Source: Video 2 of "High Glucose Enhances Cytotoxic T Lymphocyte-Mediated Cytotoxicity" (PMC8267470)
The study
The authors ask whether excess glucose affects the functions of cytotoxic T lymphocytes (CTLs), using human CD8+ T cells cultured in normal or high glucose and CD8+ T cells from control or streptozotocin-induced diabetic mice.

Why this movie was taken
It is the control-mouse condition of a 3D killing assay. EG7-pCasper mouse lymphoma cells (targets) are embedded in collagen (2 mg/ml) in a 96-well plate. Control mouse CTLs, stimulated with CD3/CD28 beads for 3 days, were added from the top at 10 CTLs per target; no dye on the CTLs is mentioned. Targets express pCasper, a GFP-RFP FRET apoptosis reporter: live targets are yellow, apoptotic ones green, dead ones lose all fluorescence. Single panel, FRET and GFP channels, 20x objective, 37 °C, one frame every 10 min for 24 h. No scale bar or clock is visible in the two frames checked.

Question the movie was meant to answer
What happens to the target cells over 24 h with control CTLs present, and when?

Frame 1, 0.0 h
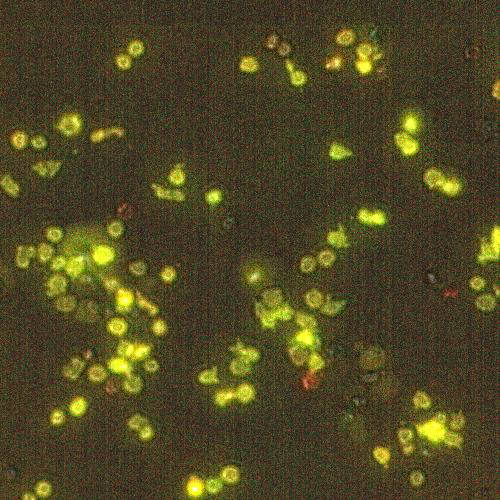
The targets are EG7 lymphoma cells held in a collagen matrix, and the CTLs added above must crawl down through the fibres to find them. In general, a CTL that recognises its target forms an immune synapse and delivers perforin and granzymes, or engages Fas; either route can activate caspase-3. pCasper reports that step: caspase cleaves the linker between GFP and RFP, FRET is lost and GFP emission rises, while later membrane rupture lets the reporter leak out. The experiment therefore tests when control CTLs reach targets, and whether those targets die by apoptosis or lose the reporter without a visible caspase phase.

At the start, most targets are alive, with combined GFP-RFP signal indicating an uncleaved reporter and well-defined cell outlines. They sit singly or in clusters, perhaps from recent division or uneven embedding. Many are round, but some are elongated or extend pointed processes, probably deforming or moving within the collagen. Their brightness varies, likely through expression level and depth. No target is clearly GFP-dominated: even the most GFP-weighted one, a round cell at the lower edge, keeps substantial RFP signal, so caspase cleavage has not visibly begun. A few dim, RFP-weighted irregular bodies may be dying cells or remnants, a small background that predates any visible attack. The CTLs are undyed and cannot be identified confidently, so their arrival must be inferred from target fate.

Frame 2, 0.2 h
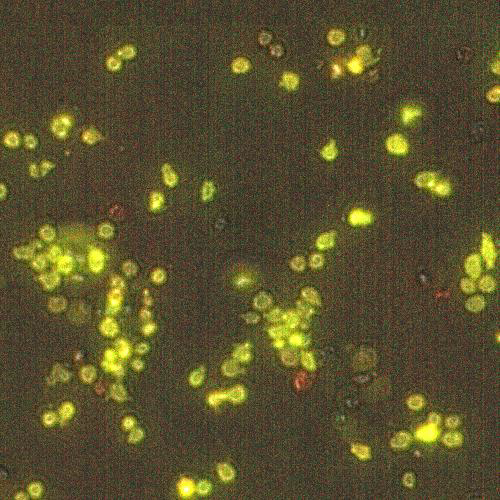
The live targets are actively remodelling their shape, and none clearly converts to the apoptotic state. In ten minutes, several elongated or pointed cells have pulled in their processes and become compact, while a rounded cell near the centre has become oval. In the large cluster and the group at the edge, neighbours have rearranged. Cycles of protrusion and retraction this fast probably reflect actomyosin activity in lymphoma cells probing the collagen, which supports the earlier guess that the elongated cells were moving. The dim RFP-weighted bodies hardly change shape, consistent with remnants. The whole field, remnants included, has shifted together, so that common displacement is stage or gel drift rather than migration.

Targets still carry intact reporter. The oval cell looks slightly more GFP-weighted, but a change in shape or focus could explain that. The greener round cell at the lower edge also keeps its RFP signal, as an uncleaved reporter should. Killing is therefore not yet evident, probably because CTLs added from above are still entering the matrix.

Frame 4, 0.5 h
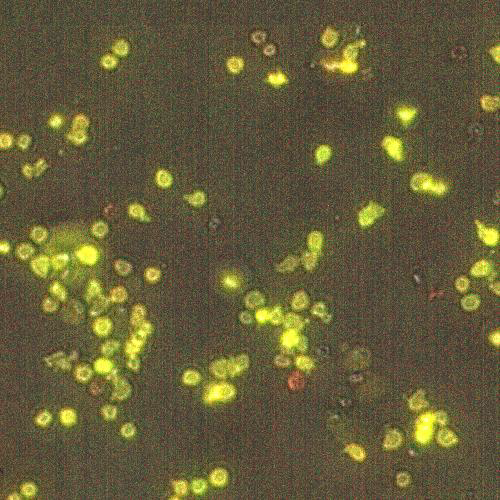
The live targets are migrating as well as changing shape, while the reporter stays intact and gives no clear sign of CTL killing. Measured against the inert remnants, which share only the common drift, several single cells have moved by up to about one cell diameter in different directions. Two cells pushed out multiple short projections and then drew most of them in. One became compact and the other finished pear-shaped and displaced. Because these projections reverse without a lasting GFP shift, they fit actin-driven probing of the collagen better than apoptotic blebbing.

The same motility probably loosens and reshapes the clusters, since neighbours in the central and left groups have separated or swapped contacts. A bright cell that briefly looked two-lobed is again a single broad body, so it gives no evidence of division. Local brightening follows compaction, overlap or focus changes. The greener round cell at the lower edge still holds its RFP signal beside intact neighbours, so its tint reflects expression, focus or background rather than cleavage. CTL contact cannot be excluded, because the CTLs are undyed.

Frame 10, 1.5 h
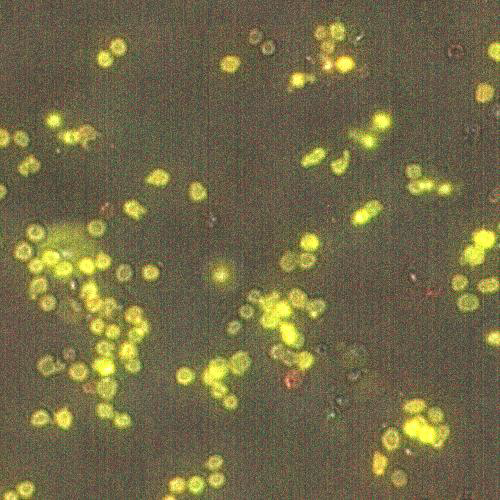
Some targets are now probably proliferating while the population stays motile, and CTL killing is still not evident. The clearest candidate is an isolated cell in the upper right: it retracts its irregular outline and rounds up by 0.7 h, elongates at 1.0 h, and is two smaller, adjoining cells by 1.2 h. That order and pace fit mitotic rounding followed by cytokinesis. Chromosomes are unlabelled, so two overlapping cells coming apart is not fully excluded. In the group at the lower edge, one large cell also gives way to two smaller ones by 0.8 h, supporting the earlier guess that division helps build clusters.

Just above the first pair, another bright body separates into two cells without clear prior rounding. One moves beside a neighbour, then becomes curved and tailed, so this may be overlapping migrating cells parting.

The daughter-like cells keep both reporter signals, indicating little detectable caspase cleavage. No lasting new GFP shift or clear loss of a live target appears, so undyed CTLs may still be searching, or contacts may not yet have become lethal.

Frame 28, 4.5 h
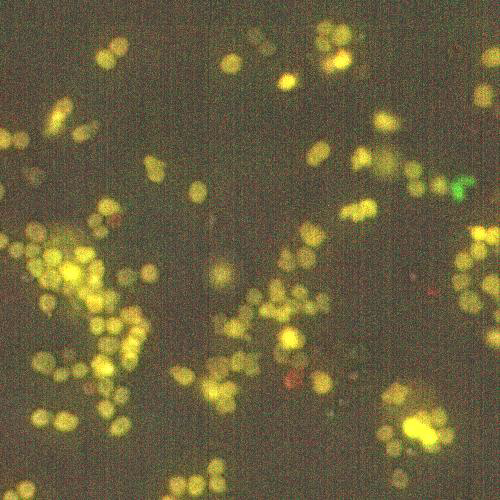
The first clear apoptotic conversion occurs in this interval, in one target at the outer end of the small chain on the right. At 3.0 h this cell has separated from its neighbours but still carries both reporter signals, and at 3.2 h it is strongly GFP-positive with almost no RFP signal, so linker cleavage took about ten minutes or less. By 3.5 h it is two-lobed, and it then breaks into irregular lobes, as expected when caspases drive blebbing and fragmentation. It still holds GFP at 4.5 h, so its membrane has probably not yet ruptured. The adjoining cell keeps intact reporter. A CTL hit is plausible, but spontaneous apoptosis is just as possible: no killer is visible, and the companion movie of targets without CTLs also shows one isolated conversion by about 4 h.

The other targets remain alive and motile. At the right edge, a bright rounded cell gives way to two smaller ones between 4.0 and 4.5 h, another probable division. The greener round cell at the lower edge now matches its neighbours.

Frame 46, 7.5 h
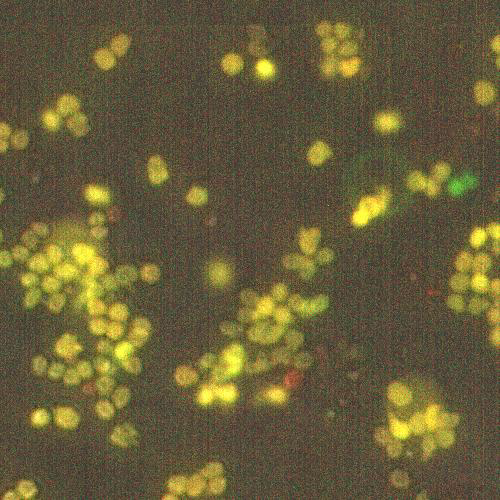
A second target probably undergoes apoptosis, while most of the population stays alive and motile. The out-of-focus cell just left of the small right-hand chain still has both reporter signals at 4.5 h, but by 5.0 h its blur is broad and GFP-dominated, so caspase cleavage probably took half an hour or less. It then becomes a faint, wider ring. That fits a dying cell moving further out of focus; freely leaked reporter should disperse rather than hold a ring for two hours.

The first apoptotic target compacts into two lobes and still holds GFP four hours after conversion, so in collagen membrane rupture can lag well behind caspase activation. At the right end of the central cluster, one target looks slightly GFP-weighted from about 6.5 h but keeps most of its RFP signal, so its reporter is essentially uncleaved.

Elsewhere, targets keep crawling and regrouping, and the upper and right-edge groups show more distinct cells, from division or cells spreading apart. Killing is therefore not yet distinguishable from background death: targets imaged without CTLs show a similar isolated conversion over the same hours, and the total area of intact reporter has grown by about a third, slightly more than in that control.

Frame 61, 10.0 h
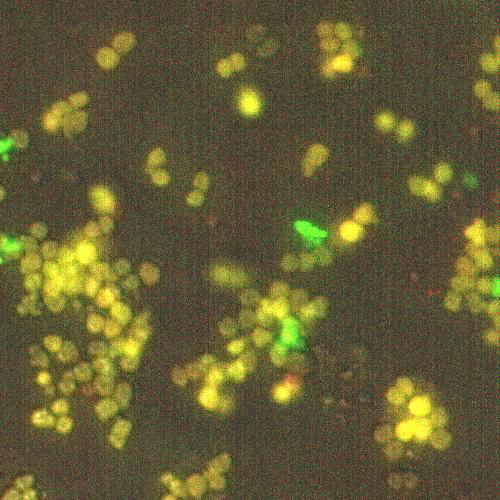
Killing is probably now gaining pace: after two likely deaths in 7.5 h, at least five targets show strong GFP by 10 h, all first apparent from about 9 h. Two are at the left edge, one is in the right-edge group, and two are in and above the central cluster. The bright upper cell still carries both reporter signals at 9.3 h but is strongly GFP-positive by 9.5 h, then becomes jagged and elongated by 10 h, so caspase cleavage takes about ten minutes and deformation follows within half an hour. Inside the cluster, a dim GFP patch from 9.0 h precedes the bright one, perhaps two adjacent deaths. Targets without CTLs show no comparable rise by 10 h, with at most one converted cell in the field at a time, so this burst is probably CTL-driven. Its clustering in time fits CTLs arriving in this plane, although they cannot be identified.

The first apoptotic target fades from two lobes to one faint body, suggesting late reporter leakage or defocus. Meanwhile, many singles become pairs, so proliferation still outpaces death.

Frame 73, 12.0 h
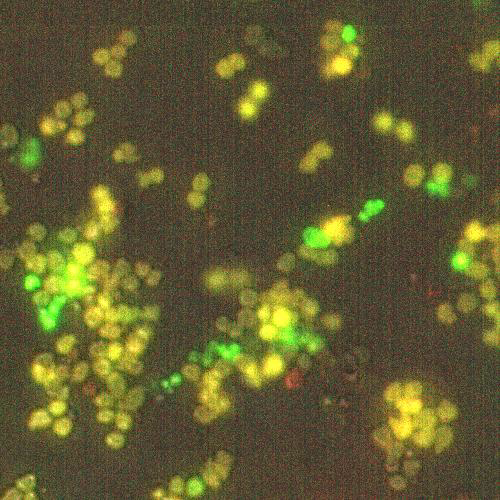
Apoptosis is now spreading through the target population. From about five strongly GFP-positive sites at 10 h, new caspase conversions appear in the right-hand chain by 11 h, at the left cluster's edge by 11.3 h, and in the top, right-edge and lower groups by 11.7-12 h. Along the central cluster's lower-left flank, neighbouring targets convert at 10.7, 11.0 and 11.3 h. That local sequence suggests one CTL killing serially or several arriving together, but neither can be seen. The large lower-right cluster is spared, so patchy CTL access explains the deaths better than a general decline in culture health.

One target above the central cluster shows the order clearly: its reporter is largely intact at 11.3 h, it is a compact GFP-positive body at 11.7 h, and it is lobed by 12 h. Cleavage thus precedes fragmentation, each taking about 20 minutes.

Proliferation continues alongside killing: a bright round cell in the upper field elongates from 11 h and is two by 12 h, and the upper-left pair becomes four, probably sisters dividing nearly together.

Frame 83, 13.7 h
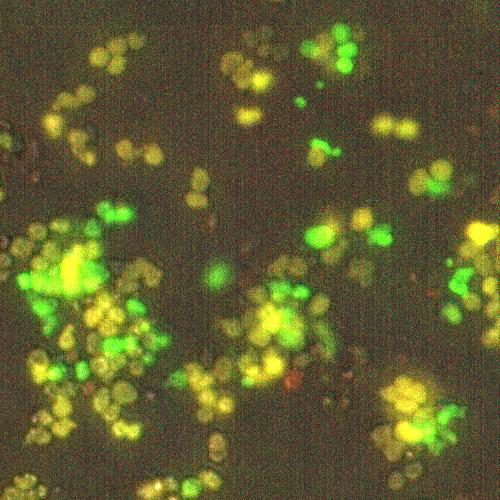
Killing has become widespread and now moves through clusters cell by cell. In the left cluster, two neighbours on the right flank become strongly GFP-positive by 12.2-12.3 h, a third by 12.5 h, others beside them and lower down by 12.8 h, and targets at the cluster's top by 13.2 h. The top group goes from one converted cell to several within about half an hour. Such local runs fit several CTLs, or serial killers, working along contacts, though the killers cannot be identified.

An isolated, out-of-focus target between the left and central clusters gives a clean time: it carries both reporter signals at 12.0 h and is GFP-dominated at 12.2 h, so cleavage again takes about ten minutes.

The large lower-right cluster is no longer spared: GFP appears inside it by 13.2 h, and its outer flank is lobed by 13.7 h. Its earlier survival was therefore delay rather than resistance, probably reflecting late CTL access. In the upper middle, one cell of a pair converts and fragments while its partner stays intact, as expected for contact-directed killing.

A GFP-positive target near the left edge disappears between 12.0 and 12.3 h, leaving faint remnants nearby, so its membrane has probably ruptured; defocus is possible. Many targets still carry intact reporter.

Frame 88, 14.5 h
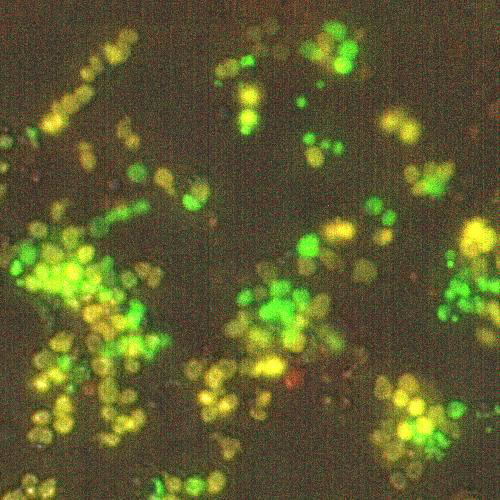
Dead targets are now losing their reporter while others are still entering apoptosis. An isolated GFP-positive target between the left and central clusters is a ghost by 13.8 h and gone by 14.0 h. Two more, on the left cluster's lower-left flank and beside the lower central chain, fade over about 30 min. Their neighbours stay visible, so membrane rupture (secondary necrosis) is more likely than defocus. Rupture can thus follow apoptosis by hours, yet empty a cell in minutes.

New conversions reach small groups: in the upper-middle group, one cell is GFP-positive fragments by 14.2 h; one of the pair above and between the two clusters converts by then, and a target nearby by about 14.3 h. The earlier upper-middle victim has separated into round apoptotic bodies, while its partner remains intact, again fitting local hits by unseen CTLs.

The upper-left targets stay intact and crawl into a line, perhaps guided by collagen fibres, so CTLs probably have not attacked there yet.

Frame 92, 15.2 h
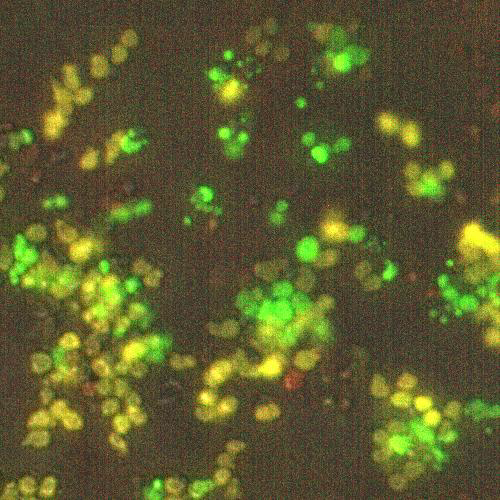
Partners spared earlier are now dying, which fits serial or successive CTL hits within small groups. In the pair between the left and central clusters, the converted cell breaks into apoptotic bodies by 14.7 h; its partner, still intact then, is strongly GFP-positive by 14.8 h and fragmenting by 15.2 h. The long-surviving partner in the upper middle also converts at about 15.0 h, so its earlier survival was delay, not protection.

Conversion can be very fast: a target crawling leftward still carries intact reporter at 14.8 h, but by 15.0 h it is GFP-positive beside a live cell, and by 15.2 h it is blebbing, with a ragged outline, while that neighbour stays intact. The killer remains unidentified, so a soluble death signal is not excluded, though such selectivity argues for contact.

Meanwhile the round GFP-positive cell nearby loses its reporter within ten minutes, leaving a faint, unlabelled round body consistent with membrane rupture. The upper-left line loosens but stays alive, and many lower-field targets still hold intact reporter.

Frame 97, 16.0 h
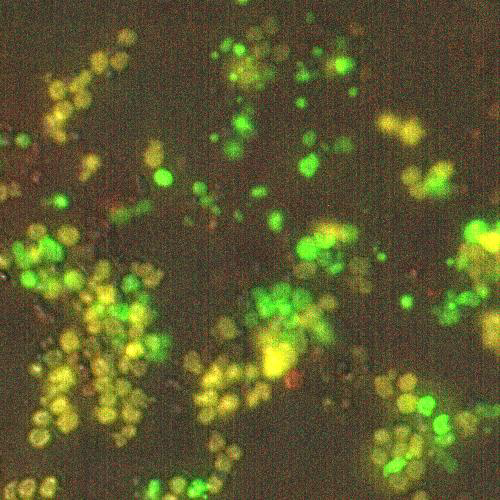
The apoptotic programme is entering a later, quieter phase in individual targets while new ones still convert. The upper-left target that converted at 15.0 h is ragged at 15.3 h, then a smooth, bright sphere by 15.7 h. Blebbing probably ends as actomyosin contraction fails, and retained GFP argues against rupture so far. Its neighbour stays intact.

In the lower-right cluster, two adjoining targets become strongly GFP-positive around 15.5-15.7 h and then separate as compact bodies. A right-edge target converts between 15.8 and 16.0 h, beside one with intact reporter. These local hits continue to fit contact by CTLs, which cannot be told apart here.

Apoptotic bodies between the left and central clusters scatter in different directions from 15.3 h, so drift alone cannot move them; crawling cells, perhaps CTLs, may be pushing them. Faint unlabelled round bodies nearby could be CTLs or emptied targets: at least one sits where a GFP-positive target lost its reporter at 14.7 h. The upper-left line and many lower-field targets remain alive.

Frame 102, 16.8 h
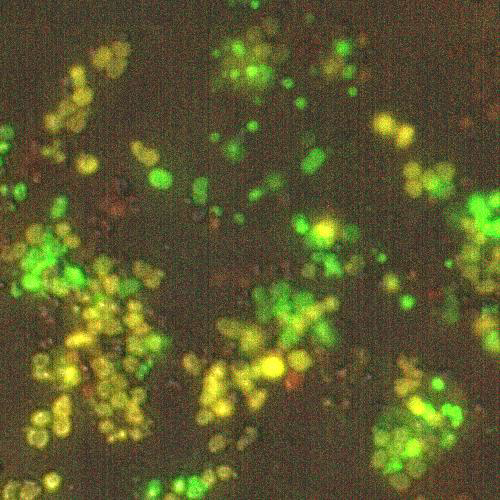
Apoptotic targets are emptying while new caspase conversions continue. The GFP-positive chain by the right edge becomes a broad, lobed patch by 16.2 h and then fades to a ghost by 16.8 h, while a nearby converted sphere barely dims, so progressive reporter leakage is more likely than a general focus change. The smear between the upper-left targets and the left cluster also loses its GFP by 16.5 h, but small RFP-weighted remnants stay at its site, so some dead targets do not vanish completely. The apoptotic sphere beside the upper-left live target becomes a broader, irregular oval yet keeps its GFP, so it has probably not ruptured; it may be starting to split or being squeezed by its crawling neighbour.

In the right-edge group, the brightest target still has intact reporter at 16.3 h but is GFP-dominated by 16.5 h. Another just below shows strong GFP only at 16.8 h, which probably marks a fresh hit. The left cluster's upper right flank also converts further, while most targets below remain intact.

The live target beside that sphere, below the upper-left line, crawls out, backs up and advances again, keeping most of its RFP signal. The line itself regroups without conversion, so access by the CTLs probably remains uneven.

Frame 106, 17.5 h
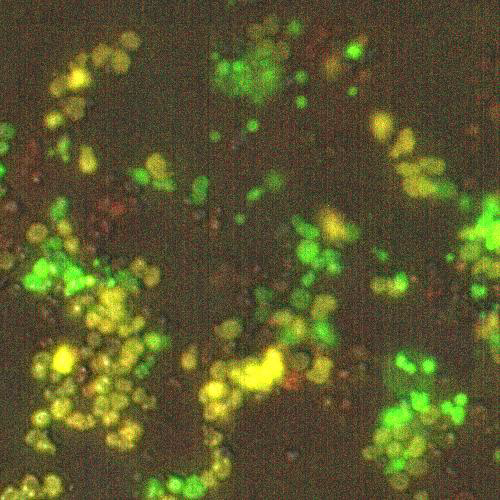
The lower-right cluster undergoes a rapid burst of apoptosis. Targets at its upper end still carry intact reporter at 17.0 h, but by 17.2 h GFP dominates there, so caspase cleavage in probably two or more cells took about ten minutes. Compact bodies separate by 17.5 h, while the cluster's lower cells keep more intact reporter. This local wave fits CTL attack. The faint GFP haze around the victims could be leaked reporter, a swollen membrane or defocus.

A blurred target in the upper middle, surrounded by older apoptotic bodies, converts at the same time: it carries both signals at 16.8 h, is mostly GFP by 17.0 h and has lost nearly all RFP by 17.5 h. Because it lies out of focus, CTLs are probably reaching targets at other depths as well.

Older victims empty meanwhile: the oval one above the central cluster dims by 17.0 h and is gone by 17.3 h, probably through membrane rupture. The upper-left apoptotic sphere instead becomes two separate GFP-positive bodies, so it has fragmented without emptying.

Beneath the upper-left line, a small body turns GFP-weighted, possibly the first hit there; the line itself stays intact. Right of the central cluster, a live target crawls to another beside an apoptotic body, which is itself displaced, perhaps by their movement.

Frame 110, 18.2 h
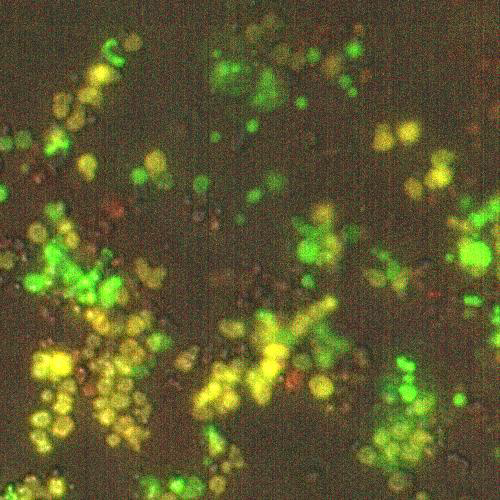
CTL killing has probably now reached the upper-left line, one of the large groups that had escaped clear attack. One target near its upper end still carries intact reporter at 17.8 h, turns GFP-positive by 18.0 h, and is a curved apoptotic body by 18.2 h beside a live neighbour. Its long survival therefore fits late CTL access rather than resistance. At the line's lower end, GFP-positive material lies against another live target, so overlap could mimic partial conversion there.

Conversions also advance into the left cluster's upper flank and reach a target below the central cluster. At the right edge, a large target shifts to GFP around 18.0 h and is a smooth, bright sphere by 18.2 h.

In the lower-right cluster, the brightest victim largely disappears by 17.7 h and a three-body remnant shrinks to one by 18.2 h, consistent with reporter loss or displacement. The surrounding haze strengthens, then weakens, compatible with leakage or defocus. The central targets remain mostly intact and stretch into columns, still motile.

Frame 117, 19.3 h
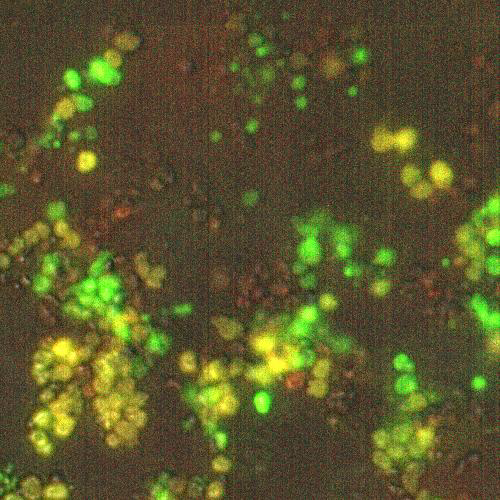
Killing advances through part of the upper-left line and invades the central cluster, and one target probably dies without a caspase phase. At the line's lower end, the target that had GFP-positive material against it still carries both signals at 18.5 h; only from 18.7 h does GFP dominate there, leaving small apoptotic bodies. The bright upper target keeps intact reporter at 18.8 h but is GFP-positive by 19.0 h. About four neighbours in the line remain intact.

Between the line and the central cluster, a target carries intact reporter at 19.2 h, yet by 19.3 h both signals are at background and only faint unlabelled outlines lie near its site. Simultaneous loss of GFP and RFP without a GFP rise is how primary necrosis is recognised with this reporter (PMC9043813), and probably reflects rapid perforin-driven lysis; leaving focus is the alternative.

In the central cluster, the outer column converts from about 18.7 h, and a target at the lower border becomes a smooth GFP-positive oval by 19.0 h. Above it, the last RFP-bearing cells convert by 18.5 h. Beside the cluster, a round live target elongates and becomes two by 19.0 h, a probable division. Most lower-left targets remain intact, so CTLs have probably not yet attacked there.

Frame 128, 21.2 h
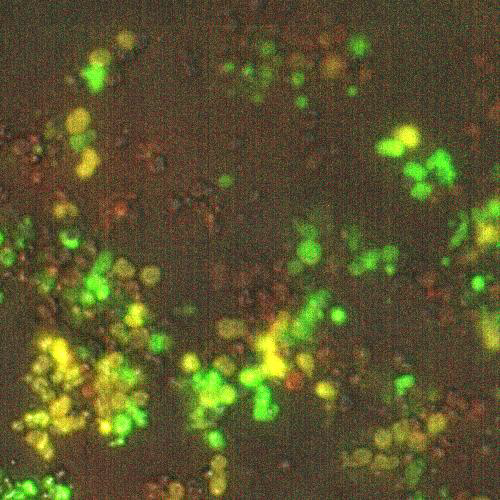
CTL killing has probably now reached two refuges: the upper-right group and the lower-left cluster. In the upper-right group, the lower targets, at least three and probably four, carry intact or nearly intact reporter at 19.7 h. One is GFP-positive by 19.8 h, GFP-positive bodies stand where it and its neighbour were by 20.0 h, another target turns by 20.3 h, and all have converted by 20.5 h. One of the pair above follows between 20.8 and 21.2 h while its partner stays intact. This stepwise spread fits serial killing or successive CTL arrivals better than a general death signal, although the killers cannot be identified.

In the lower-left cluster, the right-hand column converts at its upper end by 20.3 h and at its lower end from 20.5 h, while the left column stays mostly intact; late access again explains the survival. The lower part of the central cluster converts heavily by 21.2 h.

Older victims keep emptying: the elongated apoptotic body beside the left cluster persists to 20.8 h, then nearly vanishes by 21.2 h, probably through membrane rupture. Survivors still proliferate: at the lower end of the upper-left line, a round target becomes two adjoining smaller cells between 20.5 and 20.7 h. In the lower-right cluster, the survivors spread apart with mostly intact reporter, so killing is still incomplete.

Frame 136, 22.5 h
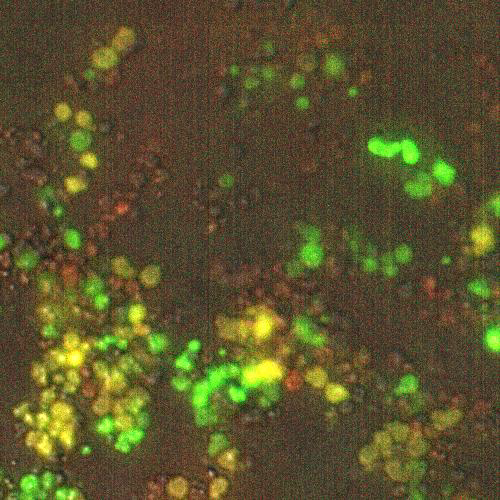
CTL killing probably continues in small groups, finishing some while other surviving targets still divide. In the upper-right group, the last partner carries intact reporter at 21.3 h but is largely GFP-positive by 21.5 h and fully so by 21.7 h, completing that group's conversion. A target on the outer flank of the lower central cluster shows the full sequence: intact at 21.7 h, a GFP-positive sphere at 21.8 h, lobed by 22.0 h and separate apoptotic bodies by 22.3-22.5 h. In the lower-left cluster's right column, new conversions appear at both ends, and the upper one becomes a row of fragments; most of the left column stays intact.

In the upper-left line, the bright apoptotic body fades from 21.8 h and nearly vanishes by 22.3 h beside visible live neighbours, favouring reporter leakage. A large oval target there elongates from 21.3 h and is two smaller cells by 21.7 h, a probable division. The pair at the line's lower end overlaps into one bright body at 22.0 h and parts again by 22.3 h, which is movement rather than a new division. Survivors in the line thus remain proliferative. The lower-right survivors regroup with mostly intact reporter, so CTL access or engagement probably remains incomplete.

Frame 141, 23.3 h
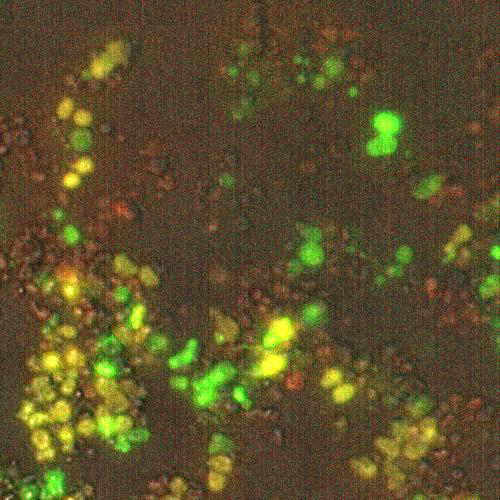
Reporter loss in older apoptotic targets is now more conspicuous than fresh killing, though CTL attack probably continues. In the upper-right group, the bright outer apoptotic cell dims from 22.7 h and is gone by 23.0 h while its neighbours stay visible, consistent with membrane rupture. The bright bodies beside it regroup from a row into two stacked lobes by 23.2 h. Dead cells cannot crawl, so shrinkage, gel movement or jostling by CTLs probably moves them.

In the lower central cluster, GFP-positive lobes appear between the two bright targets by 22.8 h and lie mostly against them by 23.3 h. An older GFP-positive body on their outer side, already converted at 22.5 h, stands apart as a dimmer sphere by 23.3 h. Overlap prevents assigning the lobes to one cell, but the two bright targets themselves keep strong RFP signal. A strongly GFP-positive body appears within the lower-left cluster between 23.2 and 23.3 h, a probable new conversion, unless it moved into focus.

Most targets in the left column and lower-right group remain intact and motile, as do the daughter-like cells in the upper-left line, so killing is incomplete near the end.

